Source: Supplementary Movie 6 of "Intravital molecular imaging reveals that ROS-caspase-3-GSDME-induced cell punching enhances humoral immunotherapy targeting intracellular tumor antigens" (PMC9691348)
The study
The authors use intravital imaging in mice to follow B16 melanoma cells that arrive in the liver after injection into the spleen, and ask how an immune response against a protein inside the tumour cells (tfRFP) could act on them.

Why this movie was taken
It is the drug-treated counterpart of Movie 5. A non-immunized mouse (Non-IM) was given NAC, a ROS inhibitor, and a 1:1 mix of two B16 lines was injected via the spleen during imaging. Top: fluorescence, with host liver (Rosa-mTom) blue, tfRFP-C3-B16 cells magenta and MLS-HyPer7-B16 cells green; coloured outlines mark tumour cells. Middle: HyPer7 ratio (F488/F405), a mitochondria-localized ROS probe; higher means more ROS. Bottom: C3 ratio (FRET/CFP), a caspase-3 probe; lower means more caspase-3 activity. No colour bar is visible. Spinning disk, 20×/0.75 objective. Clock h:min:s, absent in the first frame, 01:18:00 in the last; frame interval not stated for this movie (methods: 30 or 60 s). Scale bar 20 µm.

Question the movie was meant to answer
With NAC, do the ROS and caspase-3 signals of tumour cells in the liver change over time, and if so when and in which cells?

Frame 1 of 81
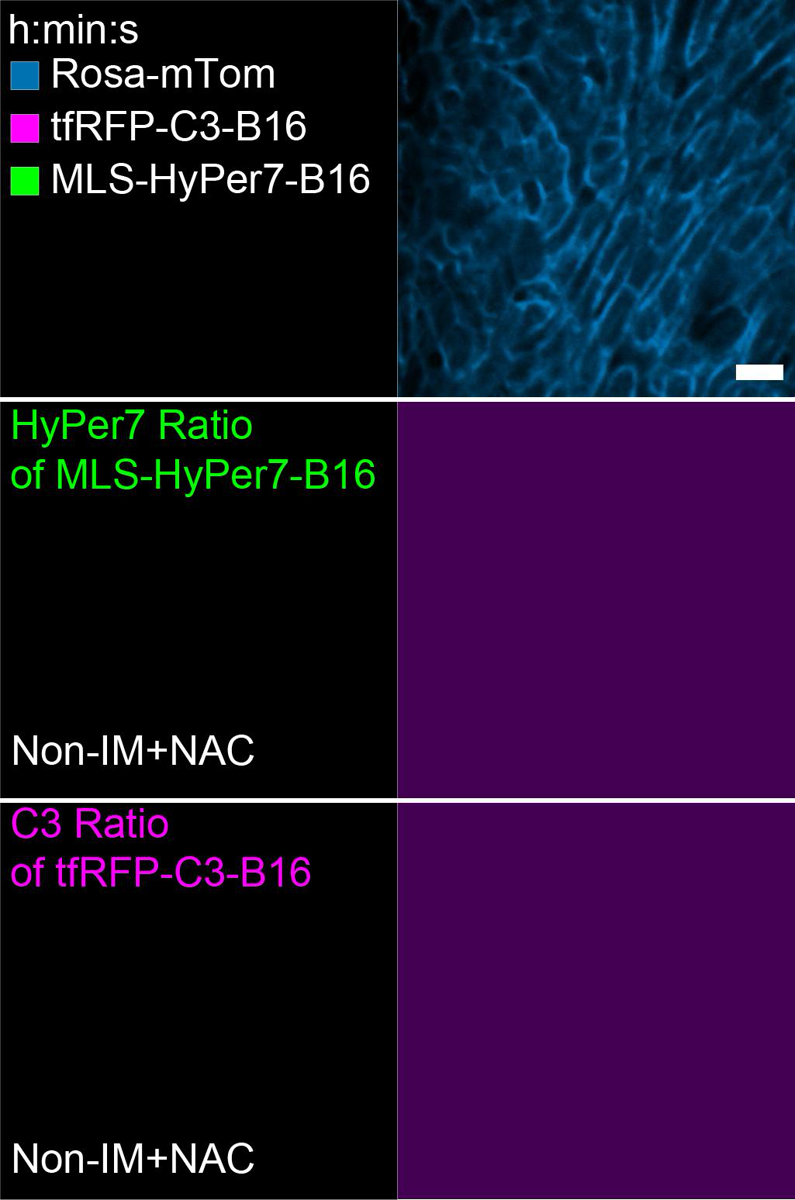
The liver is still free of tumour cells here, so this frame shows the vascular bed that will trap them. Membrane tdTomato outlines the host tissue: hepatocyte plates probably make up the broader dim areas, and the paired bright lines enclosing narrow dark channels are probably endothelium-lined sinusoids, several running in parallel. Blood from the spleen drains through the portal vein into these capillaries, so injected B16 cells should be carried straight here. Melanoma cells are generally wider than a sinusoid and tend to lodge in it, where they meet shear, Kupffer cells and neutrophils, all possible sources of oxidative stress.

The two lines report different steps of the response. MLS-HyPer7 senses hydrogen peroxide in the mitochondrial matrix; the C3 probe loses FRET when caspase-3 cuts it. Because they sit in separate cells, ROS and caspase-3 activity can be compared across the population but not within one cell. NAC, a cysteine donor that supports glutathione, should blunt oxidation, and this mouse has no primed immunity against tfRFP.

Neither tumour marker is detectable yet, and both ratio maps are uniform. That means no cells to measure, rather than low ROS or high caspase-3 activity; each cell's baseline will begin at its arrival.

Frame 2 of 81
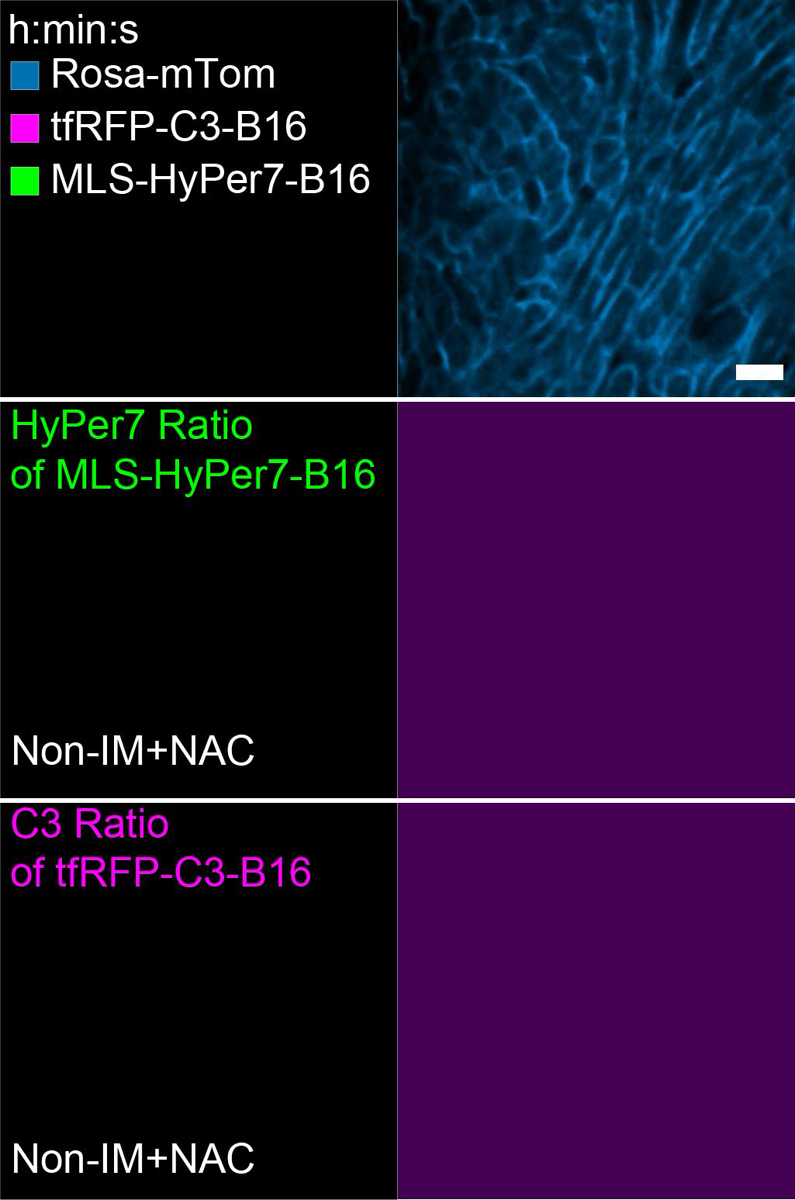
The liver is still waiting for its tumour cells: neither tfRFP-C3-B16 nor MLS-HyPer7-B16 cells have lodged in this field, and both ratio maps remain empty, so there is still no ROS or caspase-3 baseline to read. The sinusoid-like channels and the surrounding parenchyma keep their arrangement, and the same parallel membrane lines can be matched one to one. Small differences in which membranes look sharp are most likely the living organ shifting slightly through the optical plane with breathing and heartbeat, rather than vessels remodelling or dilating.

The stable host architecture gives a useful reference, because a cell that later appears and holds its place against these membranes can be called arrested rather than passing through. Cells carried in flowing blood could cross the field between exposures unseen, so the absence of signal shows only that none has been retained here yet.

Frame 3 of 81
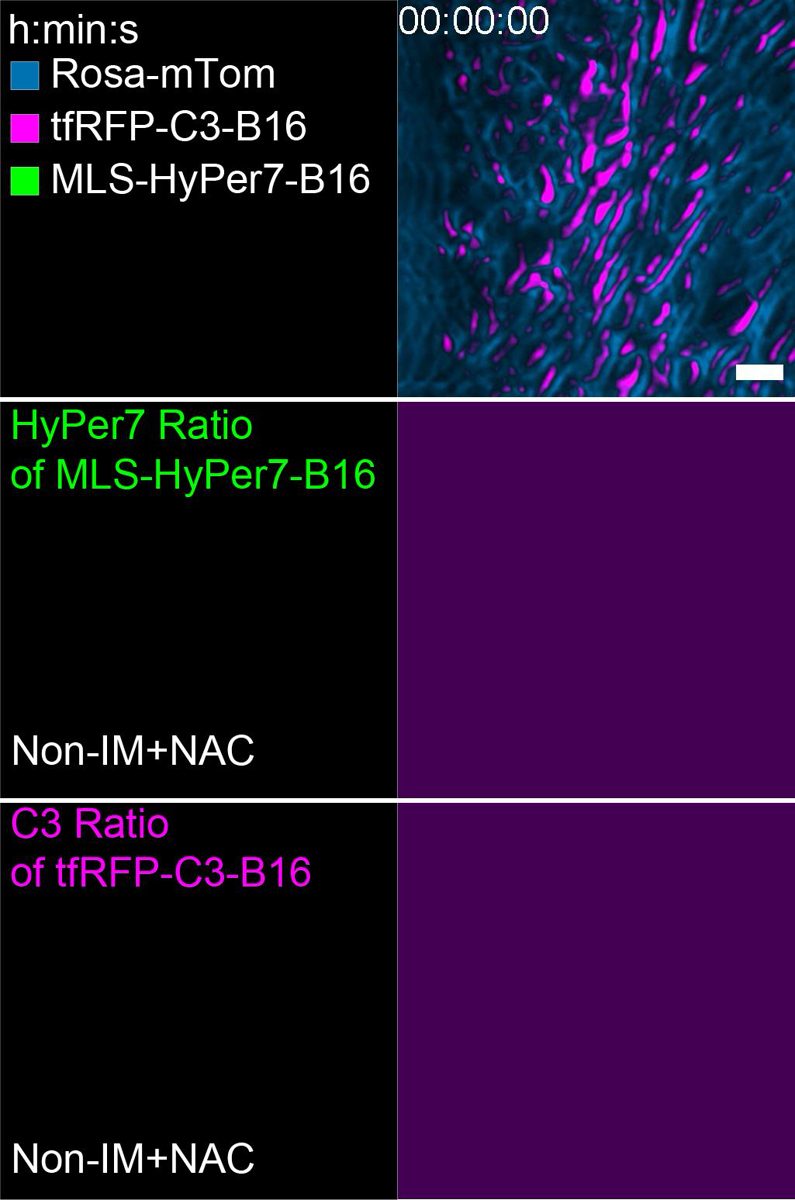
The liver is moving at clock zero, and no intact tumour cell can yet be called lodged. Signal assigned to tfRFP-C3-B16 appears across the field as narrow, parallel and sometimes branching streaks, typically about 2–4 µm wide and so thin for whole B16 cells unless tightly squeezed. They lie between the host membranes, where material filling the sinusoids would be, but they also repeat the membrane pattern displaced by about 4 µm, and the host tissue itself has shifted by about 8 µm since the last frame. Host tdTomato picked up in the tfRFP channel while the tissue moved therefore explains the streaks better than arriving cells do.

A 1:1 injection should also deliver MLS-HyPer7-B16 cells, yet none is visible. The C3 map is still empty and no cells are outlined, so neither caspase-3 nor mitochondrial ROS can be read. Cells smeared by rapid flow, or tfRFP released from damaged cells into plasma, are not excluded. Signal that persists in place and gains a C3 ratio would indicate arrested cells.

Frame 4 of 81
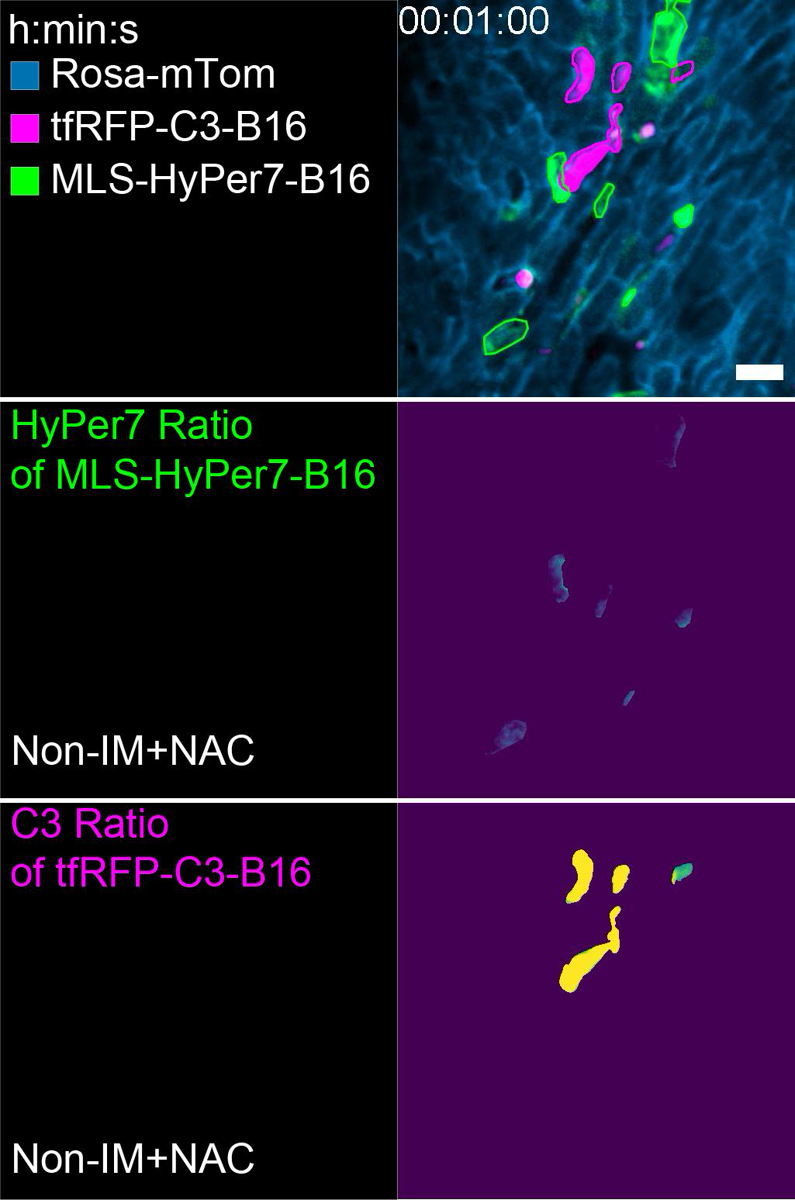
Both B16 lines have now reached the liver and appear to be lodging in its sinusoids, which gives the first baselines one minute after the clock started. Several cells are stretched along the vessel grain, as expected when a cell wider than a capillary is squeezed into it. A tfRFP-C3 cell and an MLS-HyPer7 cell lie against each other, so the two lines can share one local environment. Whether they are truly arrested depends on their holding position.

The widespread streaks of the last frame are gone and the host tissue has shifted again by several micrometres, which fits displaced host signal better than trapped cells.

Mitochondrial ROS reads low in all the measured HyPer7 cells, so arrival has not yet produced a visible oxidative burst. Three of the four outlined tfRFP-C3 cells sit at the top of the C3 scale, meaning largely uncleaved probe and little caspase-3 activity, though a first small fall would be hidden there. The fourth, a small, dim cell beside a bright HyPer7 cell, reads lower; early caspase-3 activity is possible, but weak signal or spill-over from its neighbour could explain it. NAC's effect cannot be judged from this single time point.

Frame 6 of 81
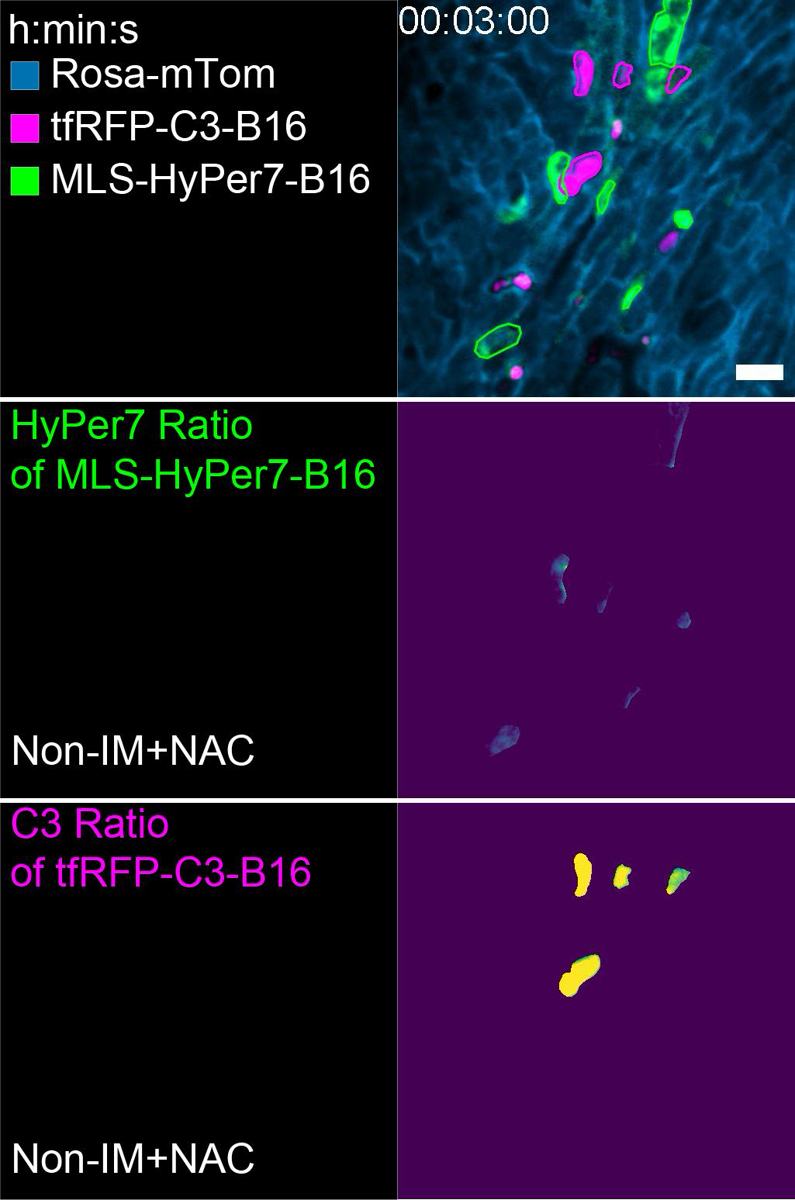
Both B16 lines are now arrested in the sinusoids: the outlined cells have kept their places against the host membranes for two minutes. The large tfRFP-C3 cell still lies against its MLS-HyPer7 neighbour but has lost its long tail. Within a minute the cell body was compact and a separate piece remained where the tail had been, smaller by now. Flow probably drew the tail out and it then pinched off, though a thin link outside the optical plane cannot be excluded. Several small tfRFP-positive bodies nearby may also be shed fragments; in lung, arrested melanoma cells are known to shed such pieces within minutes.

Shedding need not mean apoptosis, and this cell's C3 ratio stays high. A small tfRFP-C3 cell dipped and recovered; cleaved probe would not recover that fast, so this is probably noise. The cell beside the bright HyPer7 cell also reads higher now, weakening the case for early caspase-3 activity. Mitochondrial ROS remains low, apart from a brief, unsustained rise at the edge of the paired HyPer7 cell.

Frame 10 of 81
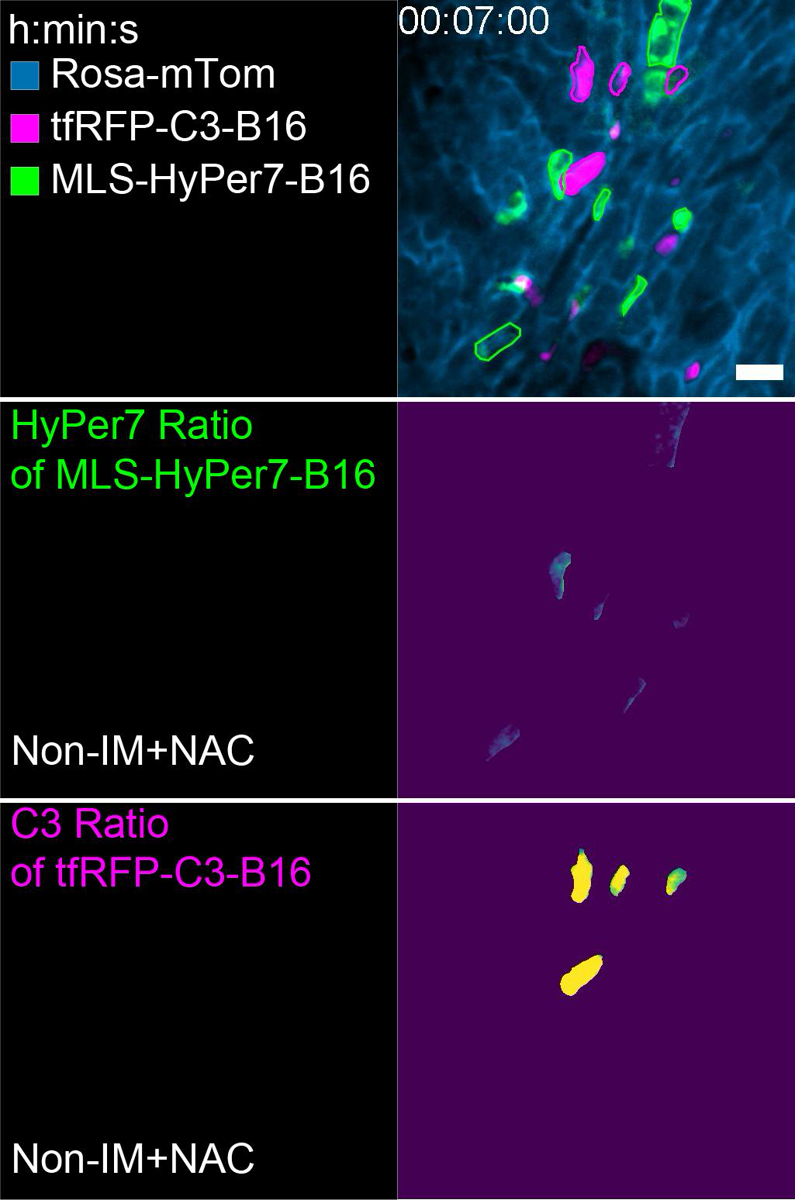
The arrested B16 cells stay lodged through seven minutes without clear activation of either stress pathway, while smaller tumour-derived material keeps turning over around them. The paired tfRFP-C3 cell has smoothed from a two-lobed body into an oval still pressed against its HyPer7 neighbour, probably as its cortex relaxed or the vessel moulded it after it lost its tail.

Several tfRFP bodies about 5 µm across come and go: one near the lowest outlined HyPer7 cell has vanished, while others have appeared and stayed for minutes. They are probably fragments carried by flow and caught again, or tips of cells crossing the optical plane; uptake by phagocytes is possible, but these are unlabelled.

Caspase-3 activity remains low where C3 stays high. The cell beside the bright HyPer7 cell is still mixed, without a progressive fall, and lower values at other cells' edges are too slight to call. Mitochondrial ROS stays low; faint patches emerging in the large HyPer7 cell could mark a small rise or merely a near-threshold reading.

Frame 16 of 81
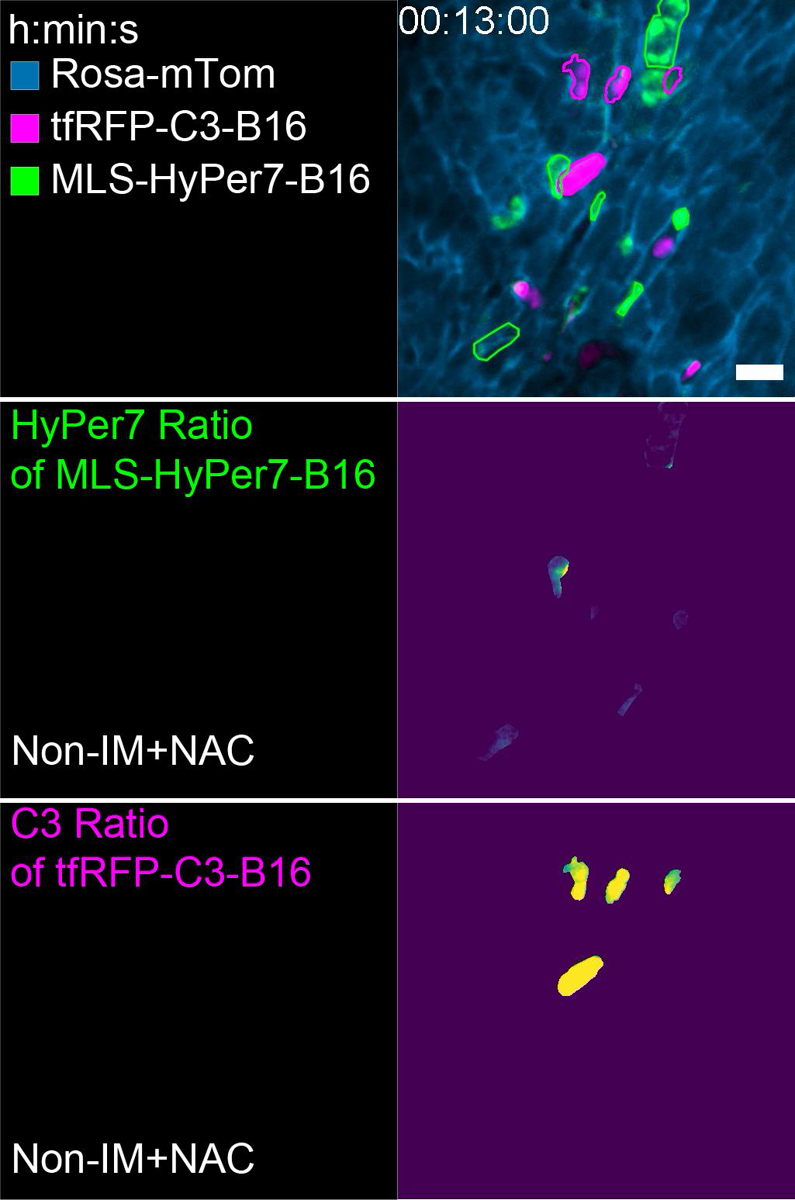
The paired MLS-HyPer7 cell now shows the first lasting change in ratio, confined to the side pressed against the tfRFP-C3 cell. The local high signal strengthened sharply at 11 minutes and has persisted, so the brief edge rise noted earlier was probably not just noise. Mitochondria there could be oxidizing as the two cells press together. Spill-over from the neighbour's C3 fluorescence could raise F488 in just the same place, however, and the rest of this cell and the other HyPer7 cells stay low, so a general ROS burst is not evident.

The tfRFP-C3 cells still show little caspase-3 activity. Three of them form a row near the bright HyPer7 cell; the one at the far end of that row, the farthest cell, changes outline repeatedly and now has a small hooked end with a lower ratio. Its thin edge has flickered this way before, so protrusion or movement through the optical plane is likelier than apoptosis. The cell beside the bright HyPer7 cell remains mixed.

Shed material keeps turning over: the piece left by the paired tfRFP-C3 cell's lost tail has dwindled almost to nothing, and HyPer7 signal beside one tfRFP body disappeared within two minutes, while that body stayed lodged.

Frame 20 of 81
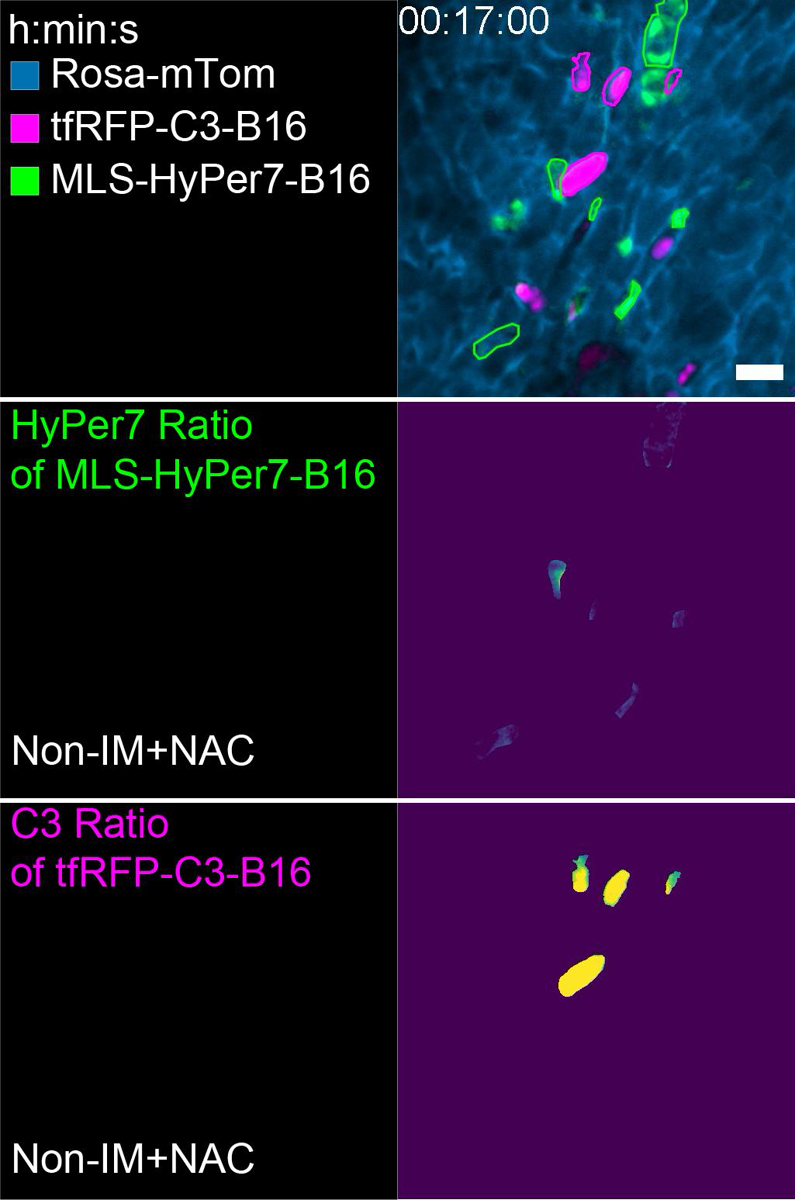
The paired MLS-HyPer7 cell is losing its local high ratio, so whatever raised it has not spread into a mitochondrial ROS burst. The hot spot against the tfRFP-C3 cell holds until 16 minutes and then falls by about half in the last minute, leaving a weaker rim, although the two cells remain pressed together. HyPer7 can be reduced again inside cells: in cultured endothelial cells the mitochondrial signal fell over about five minutes after peroxide was washed out, though not fully to baseline (PMC8466187). Mitochondria may be recovering here, perhaps helped by NAC, but one minute is quick for that. The HyPer7 cell also looks slimmer, and less overlap with its neighbour would reduce spill-over too. The other HyPer7 cells stay low.

The farthest tfRFP-C3 cell nearly vanished at 14 minutes and returned a minute later without its hook, then showed a narrow upper process again by 17 minutes. That speed supports movement through the optical plane rather than apoptosis. Its upper end still reads lower, as does much of the small cell beside the bright HyPer7 cell, but both patches are in thin, dim regions. The two larger cell bodies stay high, with little caspase-3 activity.

Near the field edge, a lodged tfRFP body becomes two-lobed, possibly starting to fragment.

